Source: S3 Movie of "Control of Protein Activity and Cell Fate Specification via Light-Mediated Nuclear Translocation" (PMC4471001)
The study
The authors engineer a single-component, genetically encoded switch from the blue-light-sensitive LOV2 domain of an oat phototropin. A nuclear localization signal is built into the end of the domain, and a constitutive nuclear export signal is added. They test the switch in cultured mammalian cells, in yeast and in C. elegans.

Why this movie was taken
It is one of three live recordings of the same construct in different mammalian cell lines; this one is HEK293 (the methods list HEK293T). Transfected cells express mCherry::LANS4, the switch with the Smad4 export signal. The single greyscale panel shows mCherry, so brightness reports where the fusion protein is and how much is there; expression differs between cells. Epifluorescence time lapse, 40x oil objective. The clock is min:sec and runs from 00:00 to 60:00 over 181 frames, about 20 s apart if evenly spaced. "ON" in the frame marks intermittent blue light. Scale bar 25 µm.

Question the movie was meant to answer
Does the distribution of the fusion protein within cells depend on blue light, and if so, on what time scale and how uniformly across cells?

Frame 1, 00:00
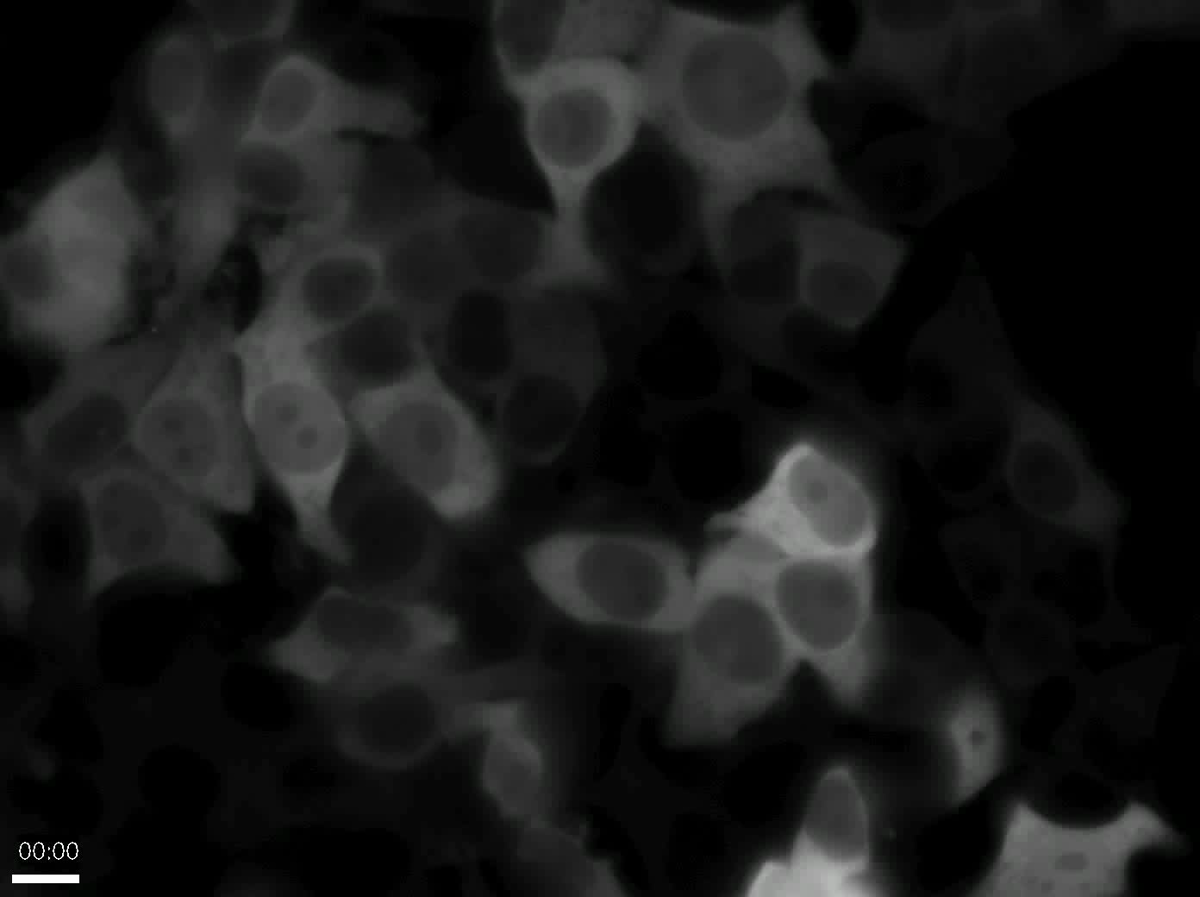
These HEK293 cells express mCherry::LANS4, a protein whose place in the cell is set by competition between nuclear import and export. From other work on LOV2, its C-terminal Jα helix packs against the core in the dark, and here that should hide the built-in nuclear localization signal from importins. The Smad4 export signal stays exposed, so the exportin CRM1 can keep carrying the protein out. Blue light makes LOV2's flavin bond to a cysteine and the helix unfolds, which should free the import signal and tip the balance inward. The bond breaks spontaneously in the dark, so the switch should reset. mCherry is excited at wavelengths LOV2 barely absorbs, so imaging itself should not trigger it.

No "ON" mark is showing, and export is winning in most cells: their nuclei are dimmer than the surrounding cytoplasm, at both high and low expression. Exclusion is incomplete. Nuclei retain signal around darker nucleoli, probably from leaky caging or slow passage through pores, though out-of-focus cytoplasm also adds light in epifluorescence. The cells also differ in degree: the spindle-shaped cell's nucleus has only about half the signal of its cytoplasm, while one elongated cell with two clear nucleoli reaches about three quarters, still plainly below the bright cytoplasm at both its ends. Each cell's later change should therefore be judged against its own starting ratio.

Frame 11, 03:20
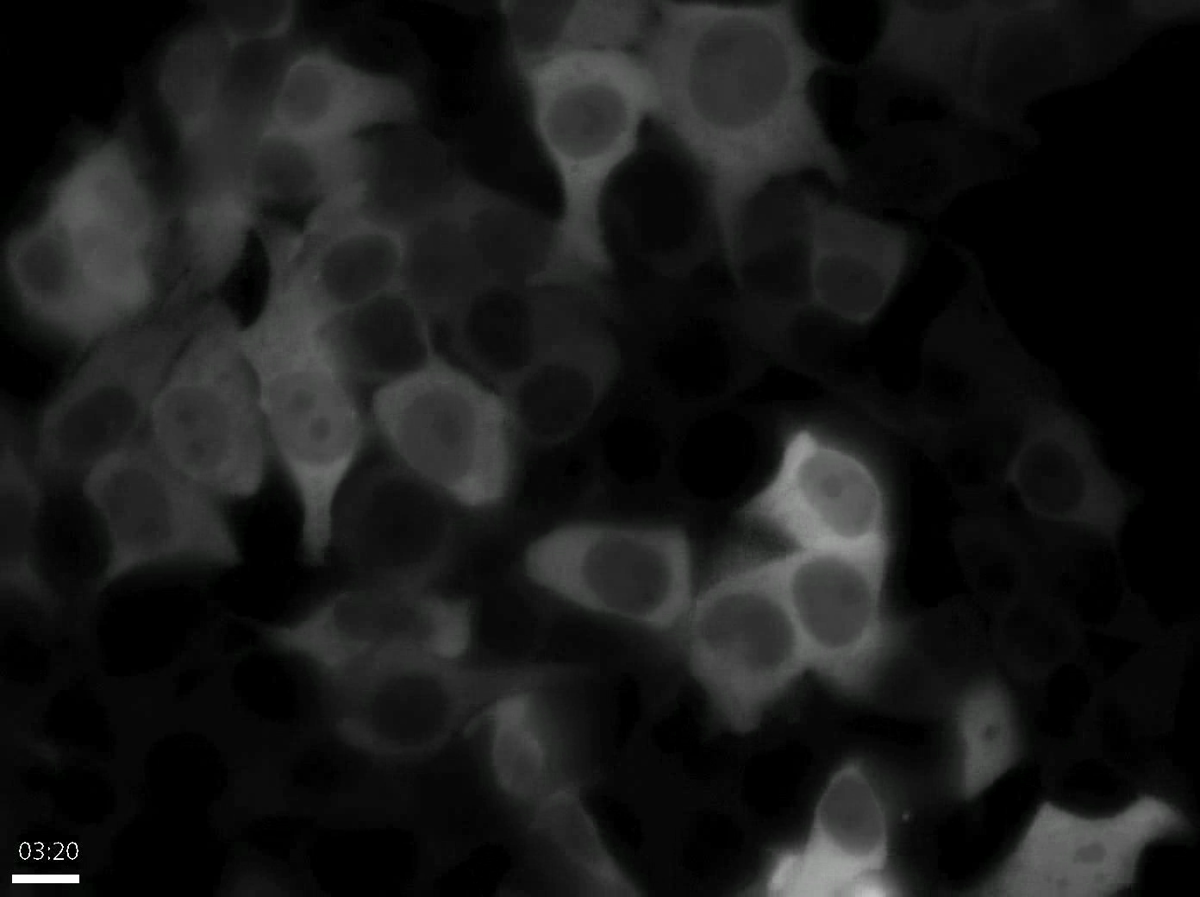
The switch is holding its dark steady state. No "ON" mark has appeared, and after more than three minutes of repeated mCherry imaging the nuclei are still dimmer than the cytoplasm in most cells, including the spindle-shaped cell and the two joined cells beneath a very bright one. The elongated cell with two nucleoli also keeps its partial exclusion, with its nucleus at about three quarters of its cytoplasm. This supports the earlier expectation that mCherry excitation does not noticeably uncage the import signal. The protein is probably still shuttling, with import and export in balance, but a steady ratio cannot show that traffic directly.

The cells themselves are moving. The bright cell above the joined pair pulls in its thin side process, the neighbour below draws up its lower margin, and the spindle cell blunts at one end, probably through ordinary actomyosin-driven edge retraction in loosely attached HEK293 cells. Because this happens before any blue light, similar reshaping later should not be credited to the switch. Changing cell thickness can also alter local brightness, so the nuclear-to-cytoplasmic contrast within each cell remains the better readout.

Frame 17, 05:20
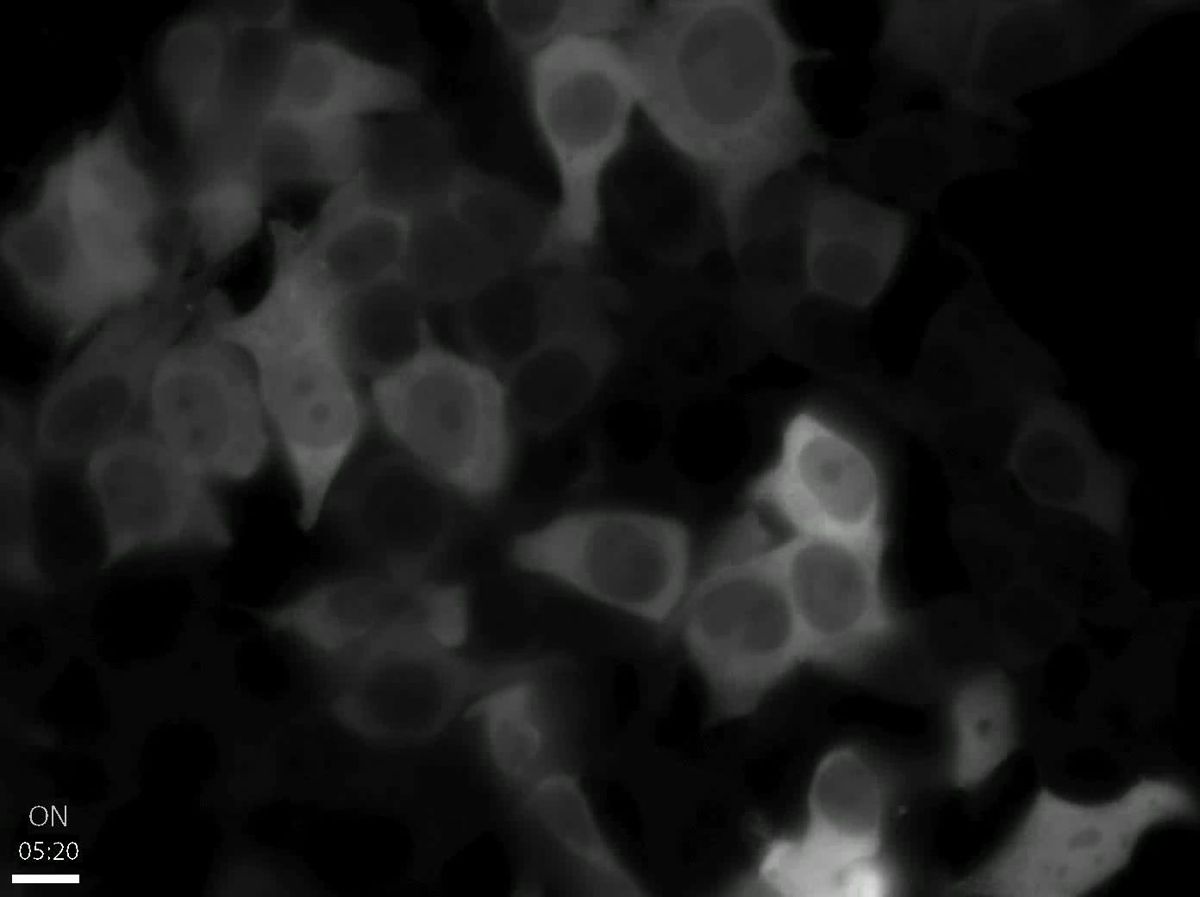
Blue light has just come on, and the switch is probably already open at the molecular level while the protein's location has barely begun to follow. "ON" first appears at 05:00, after a dark baseline in which the nuclei stayed dimmer than the cytoplasm. Twenty seconds later most still are, including those of the spindle cell and the two joined cells. Contrast looks slightly softer in the joined cells and the elongated cell, but too little to call import yet.

This lag fits the chemistry: in other LOV2 work, the flavin bond and helix unfolding take microseconds to milliseconds (PMC11324726). Importin binding and passage through pores must then move a large cytoplasmic pool against continuing CRM1 export, so transport probably sets the pace.

The elongated cell also draws in its tapered tail, and a gap opens between the bright cell above the joined pair and its neighbours. Both changes began before illumination, so they reflect ordinary motility rather than the switch.

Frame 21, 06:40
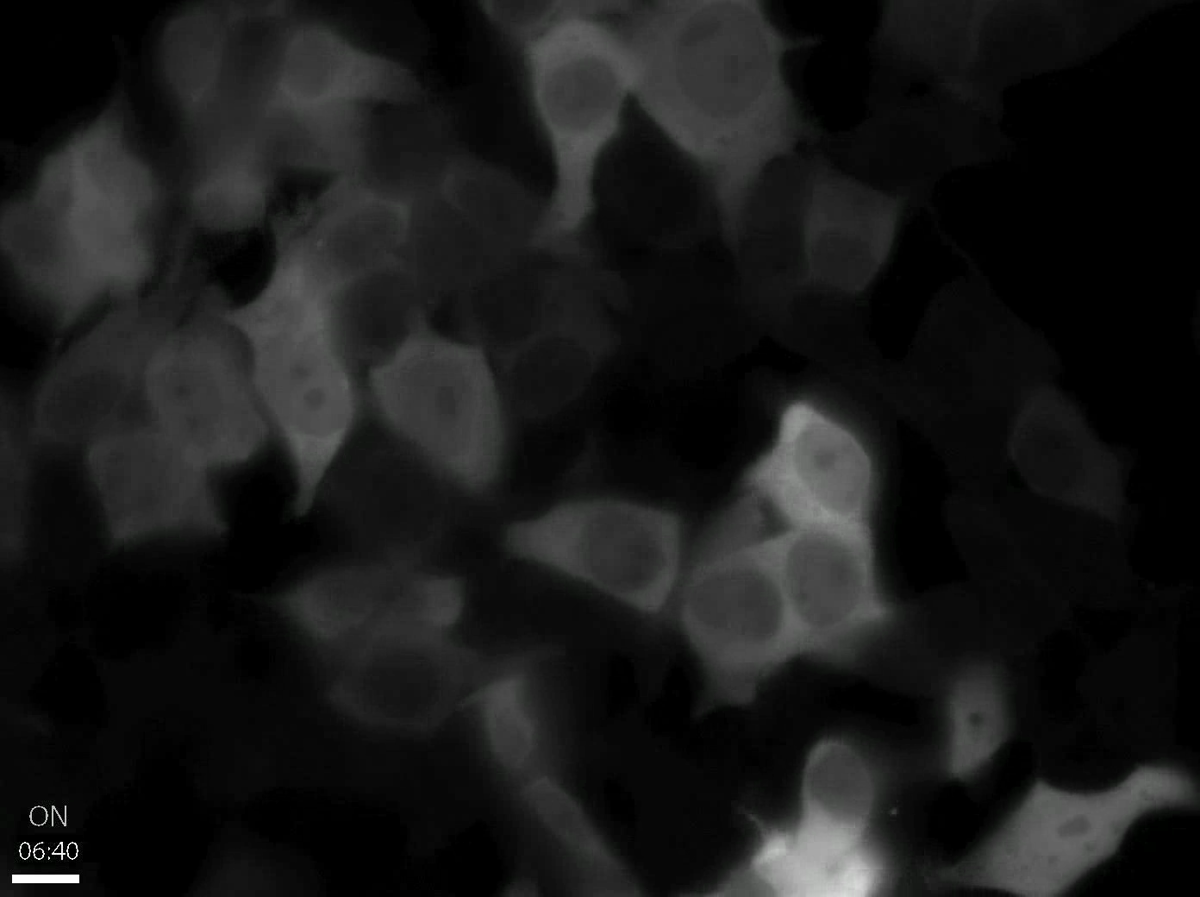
Import is now gaining on export: 100 seconds into the blue-light period, mCherry::LANS4 is building up in nuclei relative to the cytoplasm. The spindle cell's nucleus has climbed from a little over half its cytoplasmic signal to about 0.7, and the cell just right of the elongated one has lost about half of its nuclear dimness. The two joined cells show gradually weaker contrast too, though all these nuclei remain dimmer than the cytoplasm. The elongated cell has moved from about 0.8 to 0.9, its nuclear disc still just visible against the brighter tail, with nucleoli dark, so the protein is entering the nucleoplasm.

The gradual shift supports transport, rather than LOV2 opening, as the slow step. Exposed import signals are probably engaging importins while CRM1 keeps returning some protein. The cells' different positions probably reflect different starting ratios and import-to-export capacities. Softer focus could blur some of this contrast, but the same direction of change in separate cells, starting within a minute of light after a flat baseline, points to import.

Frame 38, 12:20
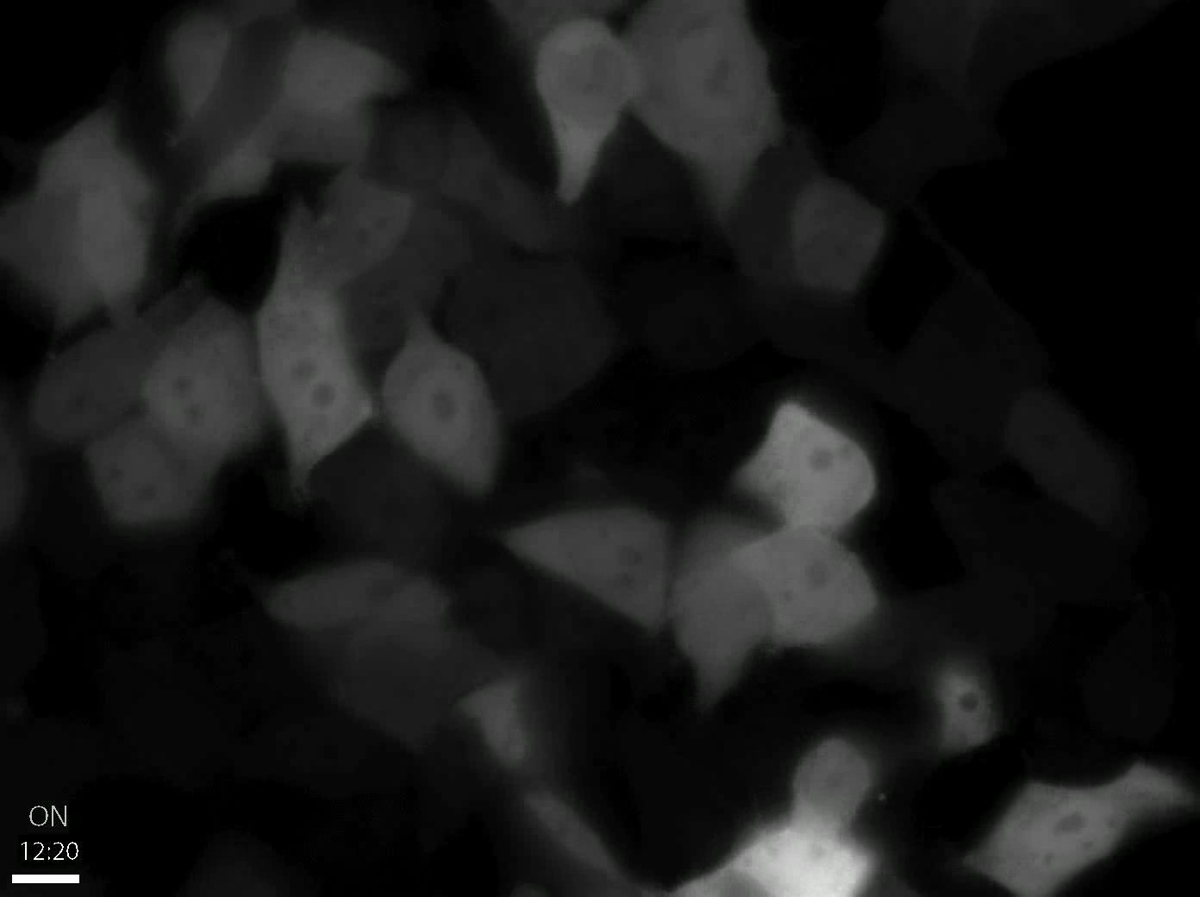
Import has caught up with export in most cells and overtaken it in some: after just over seven minutes of intermittent blue light, the cells run from slight nuclear exclusion to clear enrichment. The spindle cell still shows a faint dark disc at 09:20 and evens out by about 11:00. The right-hand joined cell keeps a dim nucleus at 09:20 and loses its outline around 11:20. The double-nucleolus cell beside the elongated one goes further, its nucleus outshining the cytoplasm from about 11:00, and the cell just right of the elongated one does the same. The teardrop cell lags, with its nucleus at about three quarters of its cytoplasm, and the rounded cell beside the saturated one also stays slightly dim.

As nuclei fill, nucleoli emerge as dark spots in the spindle and joined cells, because mCherry::LANS4 enters the nucleoplasm but is largely excluded from these dense bodies. Their sharp outlines also argue against defocus as the cause of the lost contrast.

Evenness is thus a waypoint that cells pass at different times. CRM1 is probably still exporting, and between light pulses some LOV2 domains may re-cage their import signal. The minutes-long, cell-specific course again points to transport capacity as the limit.

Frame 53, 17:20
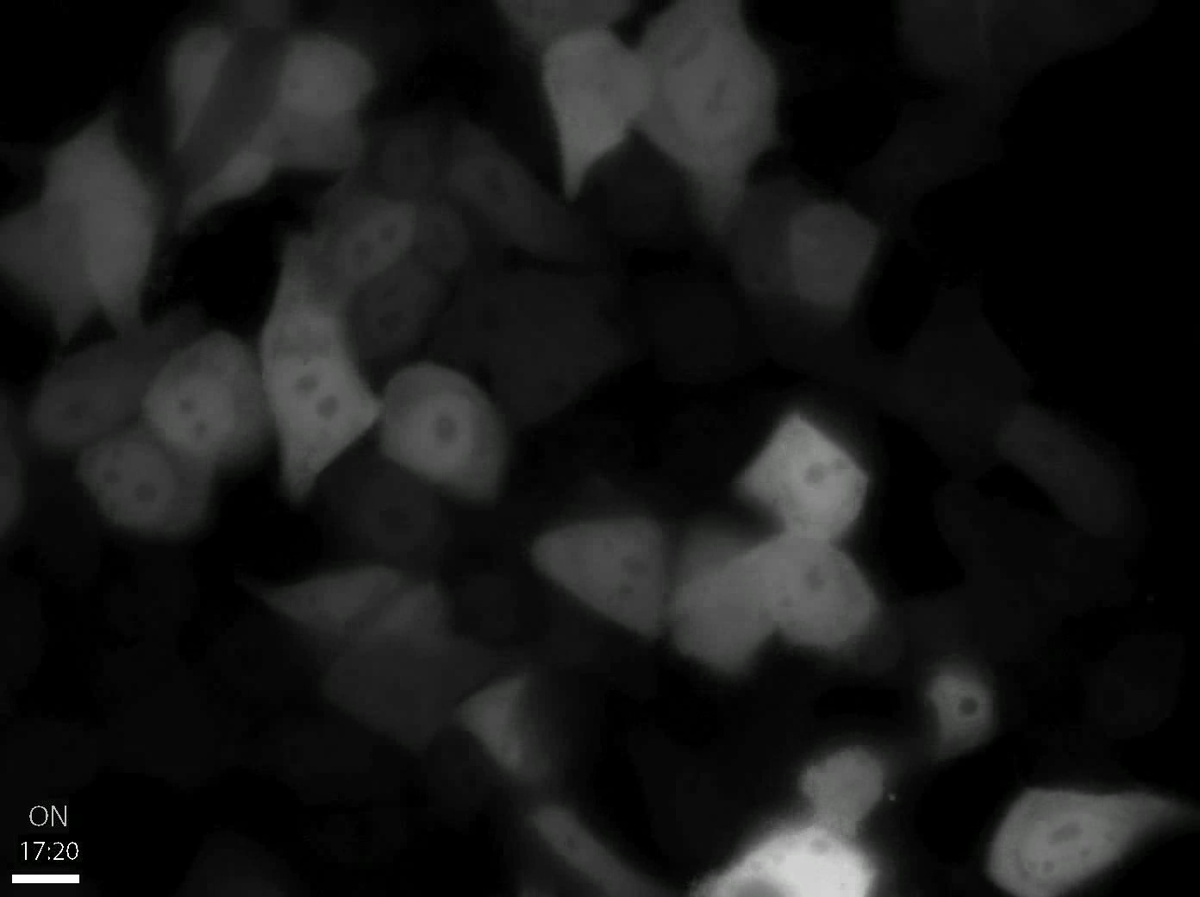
Import keeps outpacing export, so nuclear enrichment of mCherry::LANS4 deepens where it had begun and spreads to more cells. The double-nucleolus cell rises from about 1.35 to 1.7 times its cytoplasm, and the cell just right of the elongated one now shows a bright disc around a dark nucleolus against a clearly dimmer rim. The elongated cell, the cell above the crescent-shaped one's dim neighbour and a faint cell up and to the right of the elongated one also have nuclei brighter than cytoplasm. The teardrop cell, the slowest of these, loses its dim nuclear outline only by about 16:00 to 17:20.

Where each cell settles probably depends on its balance of importin-driven entry and CRM1 export, with repeated light pulses keeping many import signals exposed.

The cell right of the elongated one also retracts its pointed end and rounds up, so a thicker centre may exaggerate its nuclear signal. Yet the wedge-shaped cell (the former spindle cell) and the left joined cell also retract processes with much weaker nuclear enrichment, so rounding alone is a poor explanation.

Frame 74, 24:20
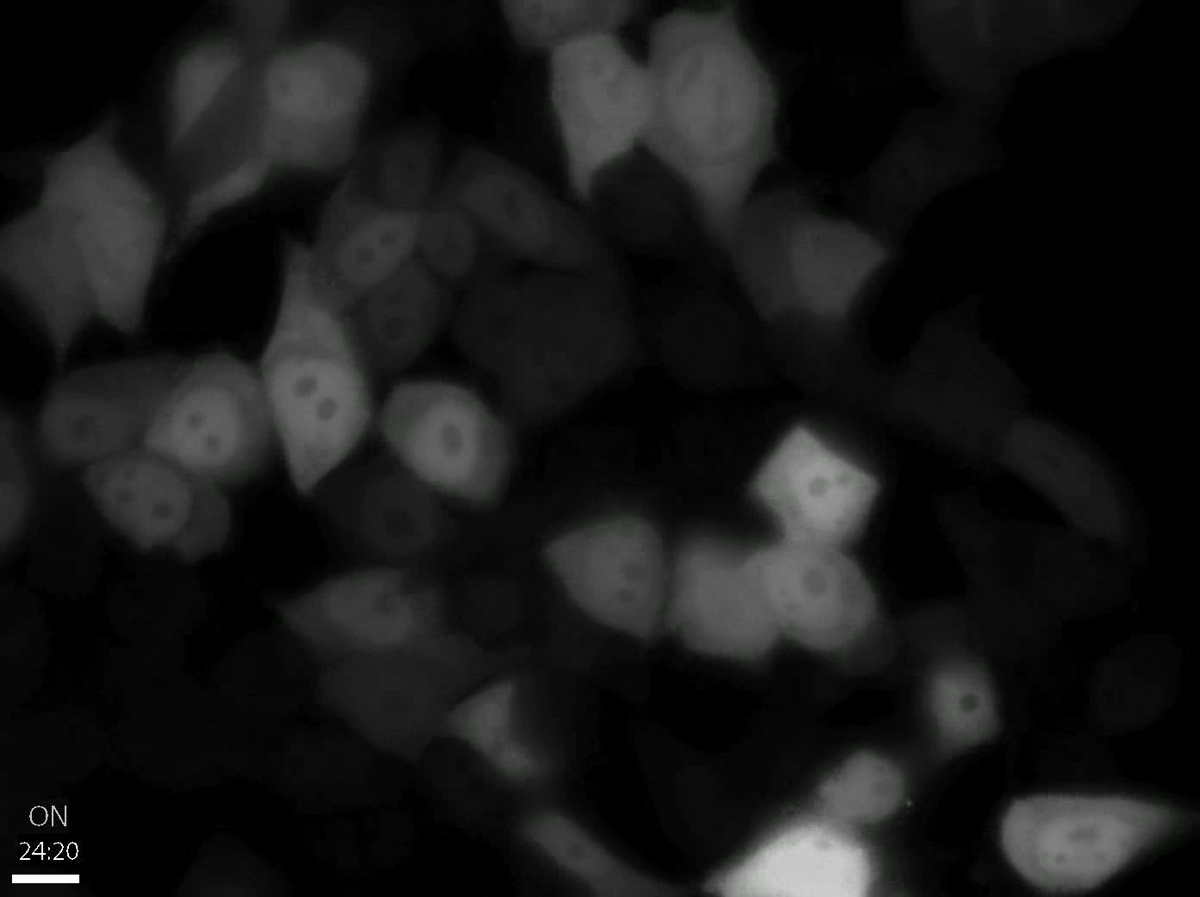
Net import is continuing, and more cells have passed evenness into nuclear enrichment of mCherry::LANS4. The right-hand joined cell is the most telling: its nucleus was dim before light and lost its outline around 11:20, but by 23:20 it stands out as a brighter disc, clearer at 24:20. The elongated cell, its double-nucleolus neighbour and the cell below that neighbour show strong nuclear signal around dark nucleoli. The faint cell up and to the right of the elongated one has swung furthest, from about half to about 1.6 times its cytoplasm. The teardrop cell is more modestly enriched.

Nineteen minutes of blue light have therefore not brought every cell to a steady state at the same time. LOV2 opens far faster than this, so the slow drift probably reflects a small excess of importin-driven entry over continuing CRM1 export, acting on a large cytoplasmic pool. Substantial cytoplasmic signal remains even in enriched cells.

The wedge-shaped cell shows only a slightly brighter centre and the left joined cell still looks nearly even. Changes in cell thickness or focus may sharpen some nuclei, but gradual enrichment across separate cells favours net import.

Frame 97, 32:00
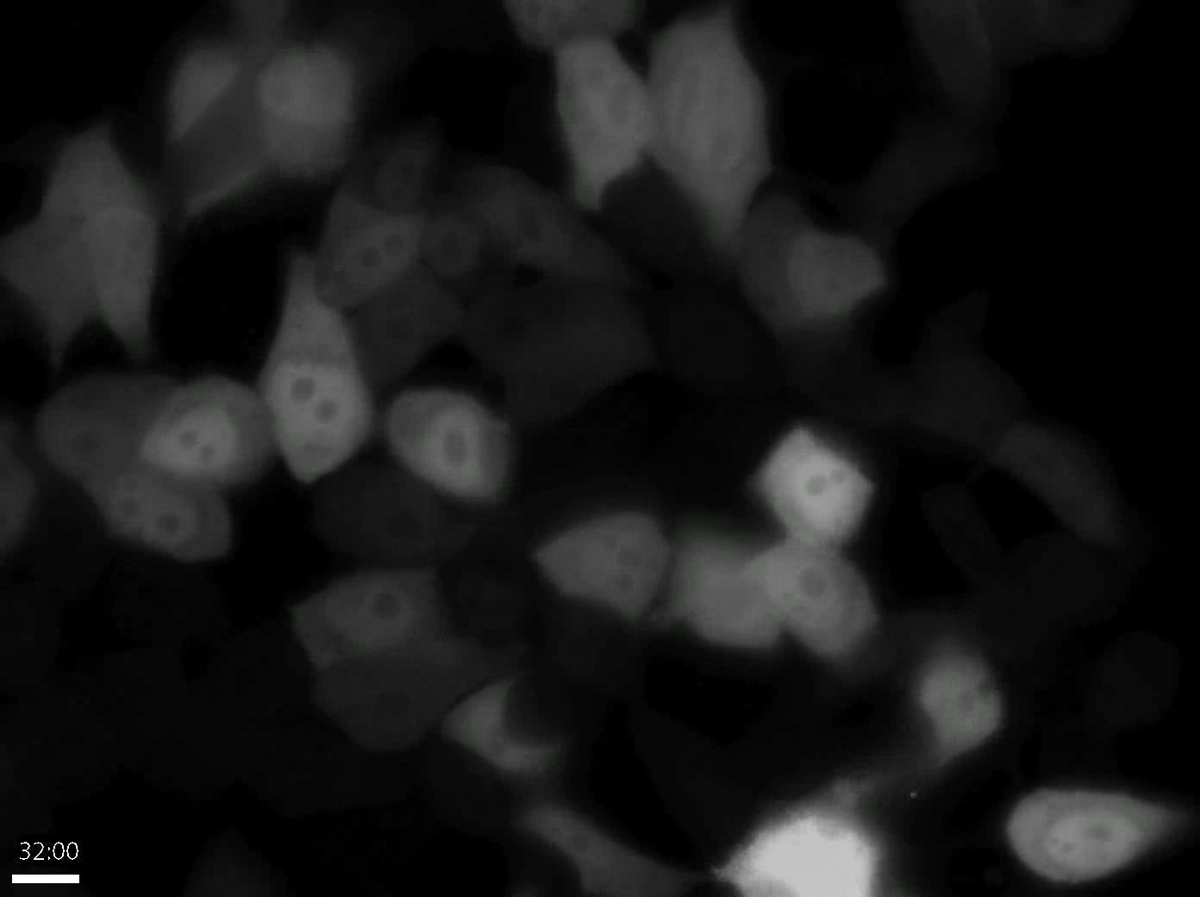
Blue light has gone off and CRM1 has already begun to win back mCherry::LANS4, although the filled nuclei are still enriched. "ON" shows until 29:40 and is gone at 30:00. Up to then enrichment was levelling off, with small further gains in the double-nucleolus cell and the cell right of the elongated one. Within a minute or so of light-off the ratios turn: by 32:00 those two cells have fallen from about 1.8 to 1.6 times their cytoplasm, and the faint cell up and to the right of the elongated one from about 1.55 to 1.35. The right-hand joined cell has barely changed, so the response again differs between cells.

In other work at room temperature, LOV2's flavin bond decays with a time constant of about 55 to 80 seconds (PMC3867380), so many import signals are probably hidden again by now. That decay may account for some of the short delay. CRM1 must still clear the nuclear pool, making transport the likely slow step from here.

The rounded cell beside the saturated one shrinks from view and its neighbour rounds up, starting before light-off. Neither change is evidence of switch reversal.

